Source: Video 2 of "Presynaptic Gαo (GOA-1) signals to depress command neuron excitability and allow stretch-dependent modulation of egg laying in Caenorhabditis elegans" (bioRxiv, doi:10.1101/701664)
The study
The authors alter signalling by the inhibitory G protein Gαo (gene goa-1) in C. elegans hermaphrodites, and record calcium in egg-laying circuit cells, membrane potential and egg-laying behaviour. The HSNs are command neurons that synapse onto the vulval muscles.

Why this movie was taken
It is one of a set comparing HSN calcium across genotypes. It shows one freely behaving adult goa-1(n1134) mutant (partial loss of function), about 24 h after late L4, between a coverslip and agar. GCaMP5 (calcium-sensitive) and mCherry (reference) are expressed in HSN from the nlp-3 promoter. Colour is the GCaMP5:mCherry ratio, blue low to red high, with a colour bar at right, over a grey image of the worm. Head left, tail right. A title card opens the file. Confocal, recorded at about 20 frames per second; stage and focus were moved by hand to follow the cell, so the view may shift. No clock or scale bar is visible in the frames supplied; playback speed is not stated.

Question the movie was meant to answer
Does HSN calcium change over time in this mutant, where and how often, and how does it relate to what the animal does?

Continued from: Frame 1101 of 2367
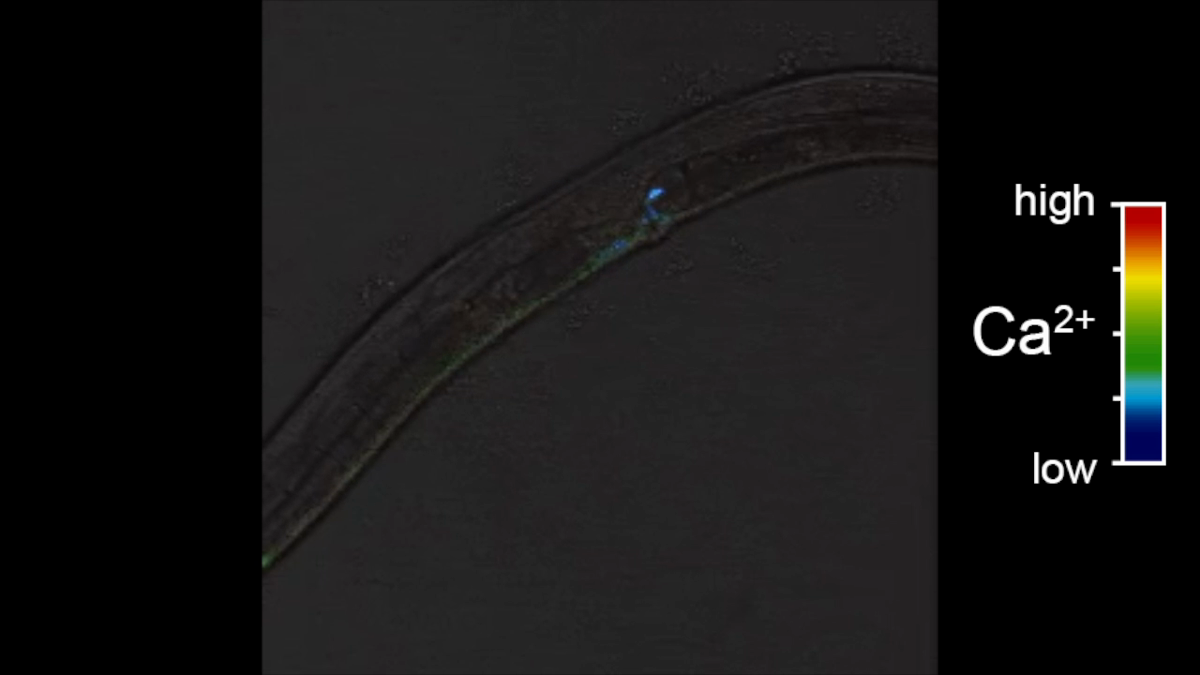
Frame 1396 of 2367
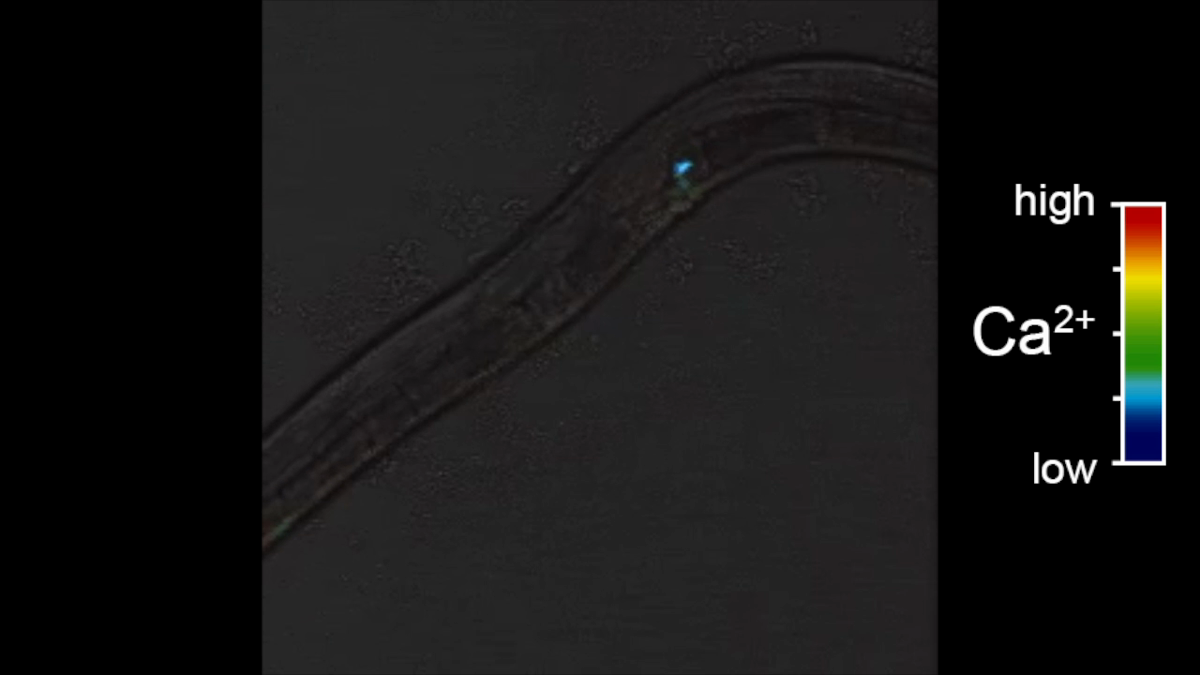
HSN fires its first clearly resolved calcium transient here, ending the quiet period. The rise takes about 8 frames, from low at frame 1129 to its plateau by 1137, roughly 0.4 seconds if playback is real time. Soma and presumed synaptic region by the vulva rise together, and the axon swelling just headward rises slightly, as expected if depolarization opens voltage-gated calcium channels throughout the cell. The neurite by the vulva is already mid-scale at 1133, when the soma has barely changed, and it peaks higher, reaching the middle of the scale while the soma stays in the lower-middle. A thin neurite loads faster, so this need not mean that firing began there; other work places the origin of HSN calcium peaks in the soma (PMC10081309).

The neurite leaves its peak by about frame 1185 and is low by about 1345. The soma holds a moderate level until about 1360, then drops and is near the low end by 1396. Faster clearance in the neurite, with its high surface-to-volume ratio, could explain this; so could weak continued firing in the soma. The axon is lost by frame 1396, so focus has shifted too.

The body is fairly extended around the vulva during the rise. The animal makes a short forward step, about half to two thirds of its body width, between about 1133 and 1157, just as HSN fires. It then slides slowly back and from about 1380 backs faster. No egg is laid. That is not unusual even in wild type, where only about 11% of HSN transients accompany an egg (PMC5142809).

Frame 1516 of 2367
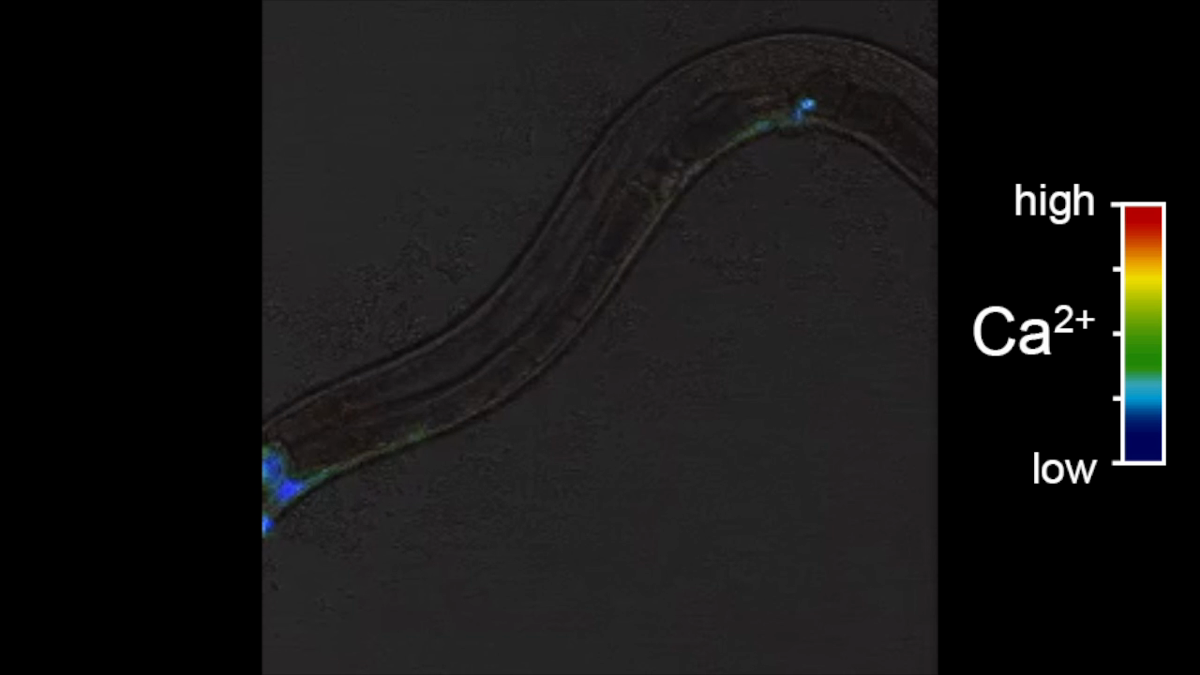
HSN settles to quiet after its transient, with no second one. The soma stays slightly above its floor until about frame 1440 and then falls near the low end of the ratio scale. The synaptic region by the vulva, too dim to read reliably while out of focus, is low as it becomes clearer around frame 1456. That suggests a single event with a slow soma tail rather than a sustained burst, so even with Gαo weakened, HSN can return below threshold, perhaps through potassium conductances opposing calcium channel opening.

Meanwhile the animal backs up in two steps, with a small forward movement between them around frames 1445 to 1475. The body moves tail-first past debris, and the ventral bend behind HSN advances headward until the vulval region lies on its inside. HSN does not respond, so a ventral bend during backing is no more sufficient to trigger it than one during forward crawling.

The large low-ratio cluster appearing headward from frame 1496 is probably other nlp-3-expressing head neurons, brought into view by this backing, along with HSN axon endings. It is not a new HSN calcium signal. No egg is laid in view.

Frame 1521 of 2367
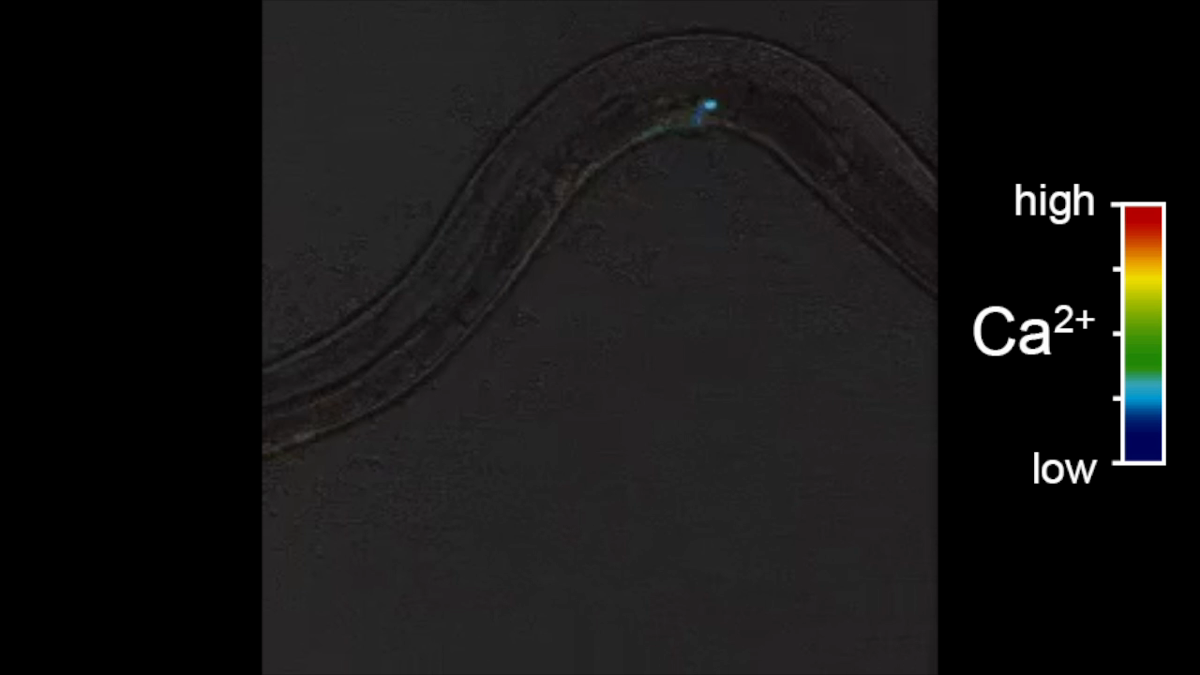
HSN stays quiet over these five frames, about a quarter of a second if playback is real time. The soma remains in the lower part of the ratio scale, perhaps slightly lighter but within flicker, while the presumed synaptic region beside the vulva reads lower still. The axon just headward dims without a clear ratio rise. No second transient is starting in either compartment, which slightly extends the silence after the single event near frame 1150 but says little about firing rate in this mutant.

The animal has almost stopped backing. The vulval region stays on the inside of the same ventral bend, and debris appears to shift together with the body, so this displacement is mostly the stage recentring on HSN. The head neurons leave view for the same reason; their loss is not a fall in calcium. HSN's silence while the ventral bend is held again shows that this posture alone does not trigger it. No egg is laid in view.

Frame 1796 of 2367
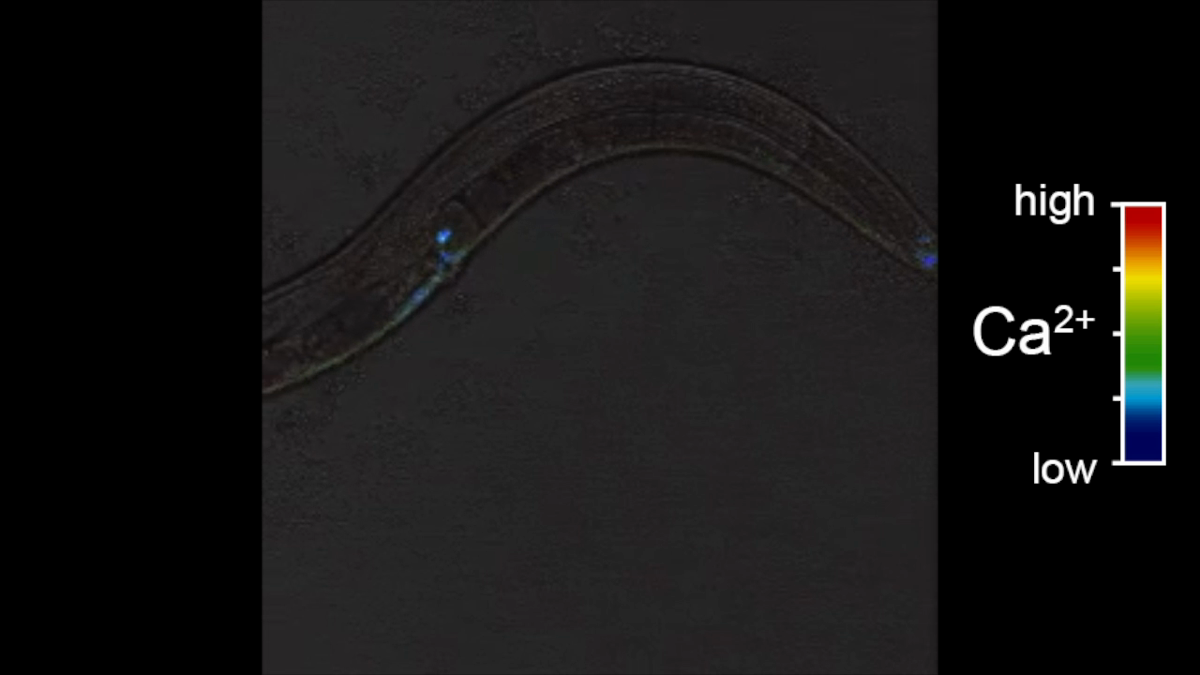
HSN stays quiet as the animal switches from backing to forward crawling. The slight soma lightening at frame 1521 is gone by the next few frames, so it was flicker while the stage was moving rather than calcium left over from the transient. The soma then settles near the low end of the ratio scale, and the synaptic region by the vulva and the axon swelling headward remain low. At 1796 the soma lightens modestly without a matching synaptic rise, too little to call a transient.

Forward movement is fastest at first and nearly stops after about frame 1704. The ventral bend passes tailward of HSN, taking the vulval region off its inside without evoking a response. Neither reversing direction nor leaving the bend, then, is sufficient to trigger firing here.

The low-ratio signal at the tail tip belongs to other posterior cells, not the headward-running HSN axon. A rounded outline beside the soma, probably a retained egg, persists, and none is laid in view, so retained eggs alone are not driving HSN.

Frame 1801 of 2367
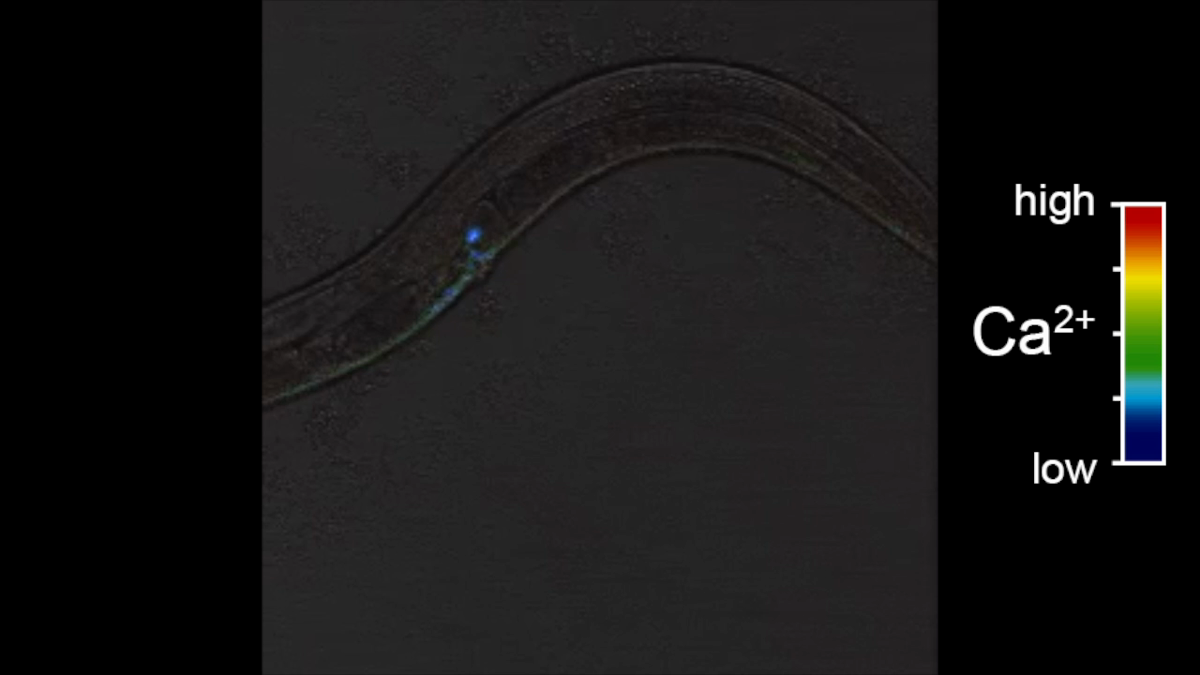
HSN stays quiet: the soma's slight lightening at frame 1796 does not grow, and its ratio is back a little lower by frame 1801. That reading was therefore probably flicker or focus rather than the foot of a transient. The presumed synaptic region by the vulva and the axon swelling just headward also stay near the low end of the scale, so no compartment shows calcium entry starting. The axon can be followed somewhat farther headward, still at mid-scale where it is faint, as expected if background raises the ratio there.

The animal is essentially paused. Its bends keep their shape, and debris shifts together with the body, so the stage is being recentred on HSN; the tail cells leave view for that reason. The probable egg beside the soma remains inside and none is laid. This interval, about a quarter of a second if played in real time, only slightly extends the silence since the transient near frame 1150.

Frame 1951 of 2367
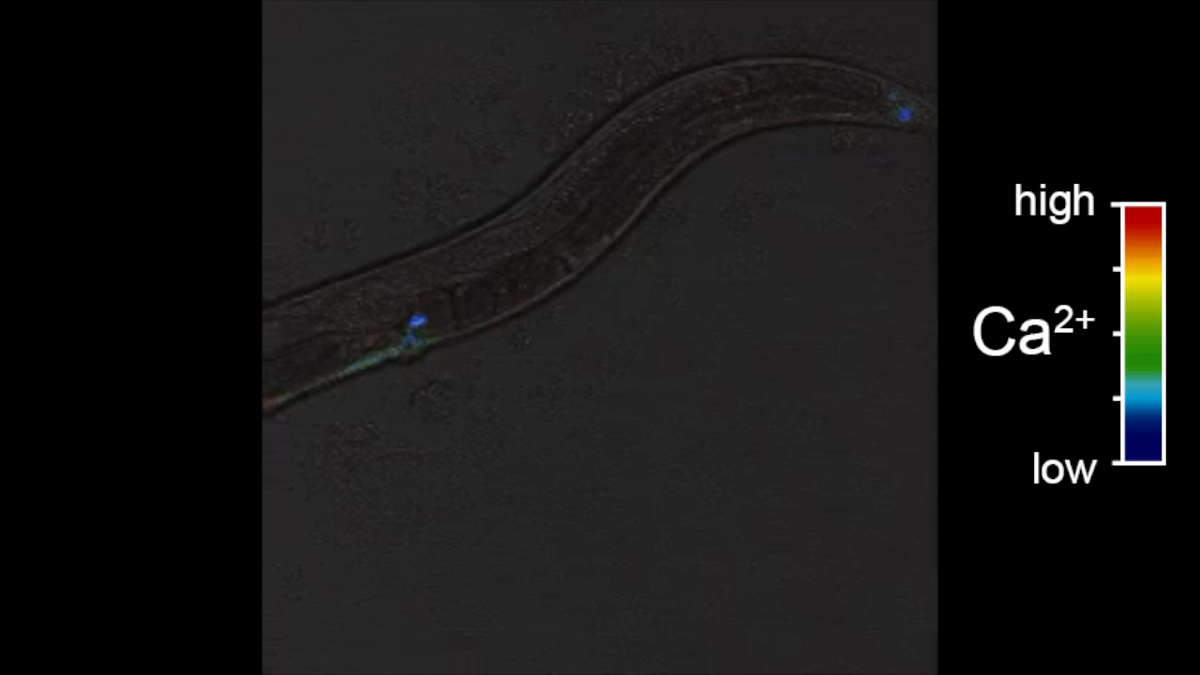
HSN stays quiet as the animal resumes forward crawling. The soma and the presumed synaptic region by the vulva remain near the low end of the ratio scale throughout, so the silence since the transient near frame 1150 continues. The axon just headward loses its low-ratio patches between frames 1901 and 1951 and reads closer to mid-scale. A local calcium rise in the axon is possible, but without a matching rise in soma or synapses, the swelling leaving focus and letting background raise the ratio is likelier.

Crawling is clearest from about frame 1876 to 1926: the ventral bend passes tailward and the tail enters view. The shallow dorsal bend also passes the vulva, which ends near its outer side. HSN does not respond, so neither bend direction is sufficient to trigger it here. Rounded outlines tailward of the soma are probably several retained eggs; none is laid in view.

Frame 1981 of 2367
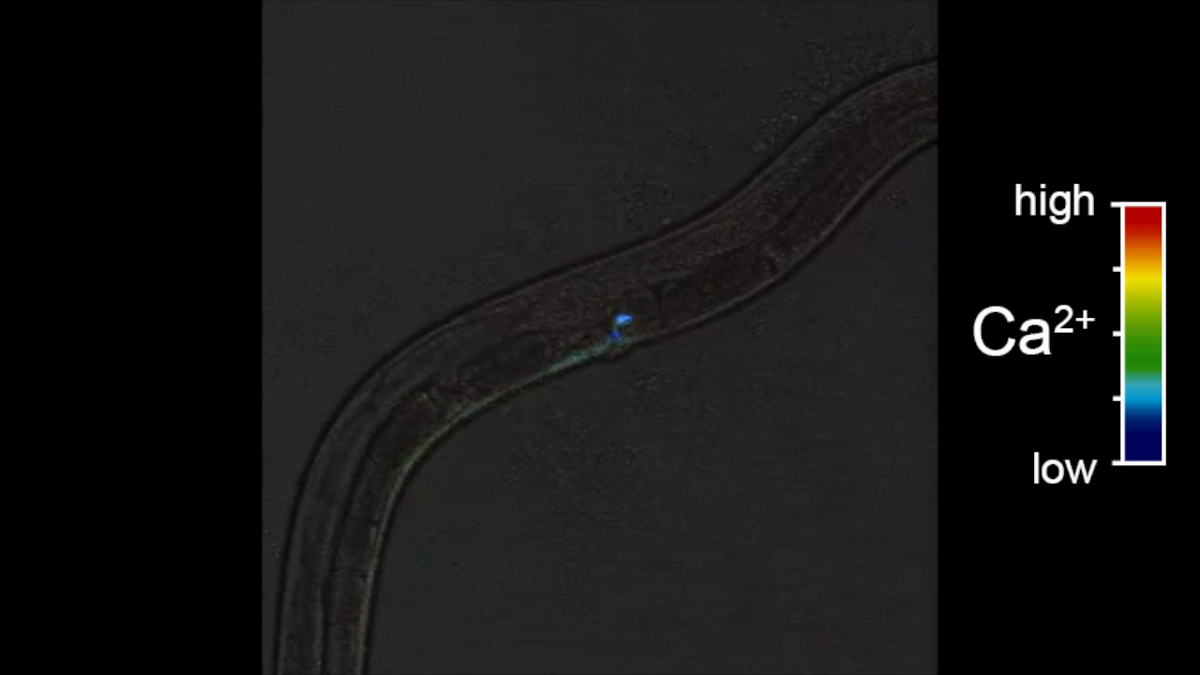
HSN remains below a clear transient, although its soma calcium may have edged up. The soma's ratio lightens slightly from about frame 1961 and holds there through 1981, still in the lower part of the scale, while the presumed synaptic region by the vulva stays lower. A small subthreshold depolarization is possible, but similar soma-only lightening near frames 941 and 1796 came to nothing, so a focus change is at least as likely. If the neuron is starting to fire, both compartments should climb together, as they did near frame 1150.

The axon just headward regains lower-ratio patches, supporting focus loss rather than a local calcium rise at frame 1951. Its faint headward stretch still reads mid-scale.

The animal creeps forward only slightly; debris moves largely with the body, so the stage is mainly recentring, bringing a deep ventral bend headward of the vulva into view and losing the tail. Probable eggs remain on both sides of the vulva, and none is laid in view.

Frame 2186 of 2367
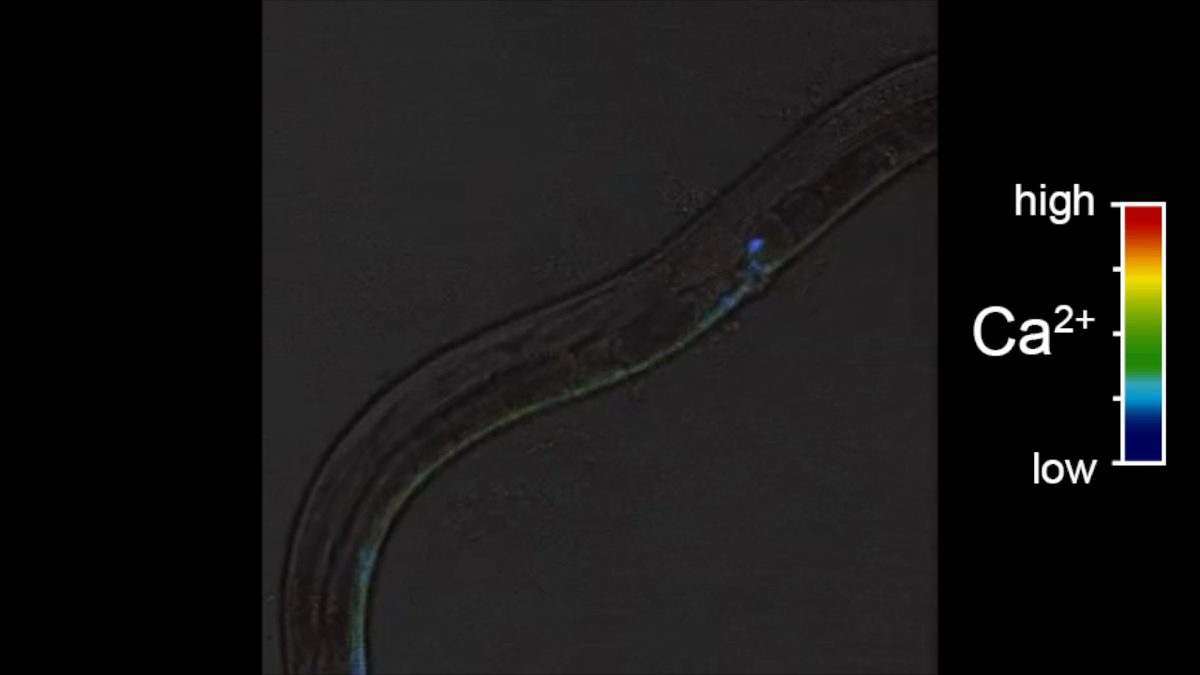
HSN calcium settles back without firing: the soma's slight elevation at frame 1981 fades to near the low end of the ratio scale by about frame 2083 and stays low. That earlier lightening was therefore probably focus or, at most, a small subthreshold depolarization. The presumed synaptic region by the vulva also remains low, and the axon swelling just headward gains low-ratio patches as it becomes clearer, so no sampled compartment shows calcium entry.

The animal meanwhile backs up, mostly between frames 2118 and 2152. A dorsal bend passes from tailward to just headward of the vulva, as expected when body waves run toward the head. After a brief stop it starts forward again from about frame 2165. HSN does not respond to the backing, like the first bout, nor to the switch back to forward movement.

The bright low-ratio cluster far headward at frame 2152 is probably the head neurons again, carried into view by backing. A probable egg remains tailward of the soma, and none is laid in view.

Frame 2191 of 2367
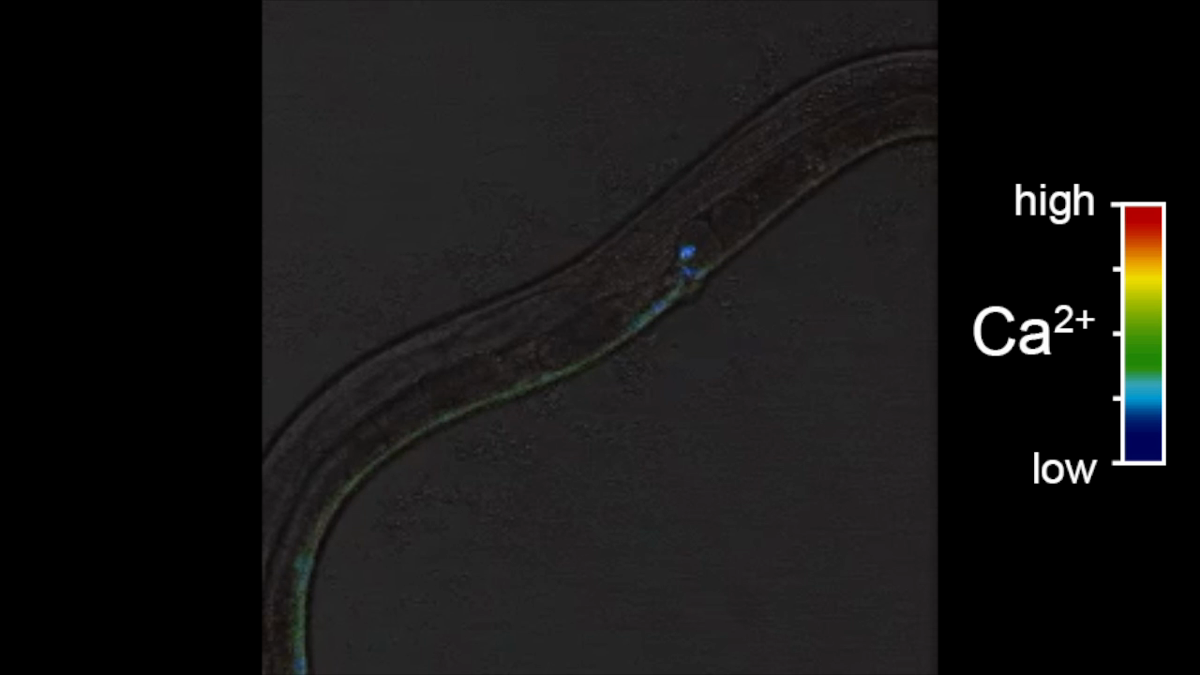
HSN stays quiet over these five frames, about a quarter of a second if played in real time. The soma and the presumed synaptic region by the vulva both remain near the low end of the ratio scale. The soma's slight lightening is within flicker, so no new transient is starting and the silence since the one near frame 1150 is only marginally extended.

Along the axon, the swelling just headward of the vulva keeps its low-ratio patches. A second low-ratio patch far headward holds the same distance from the soma, so it is a structure fixed in the animal, perhaps another axon swelling or a labelled ventral cell, rather than calcium spreading along the process.

The short forward movement that followed the backing has nearly ended: the bends keep their places relative to HSN, and debris shifts mostly with the body as the stage recentres. Two rounded outlines tailward of the soma are probably retained eggs, and none is laid in view.

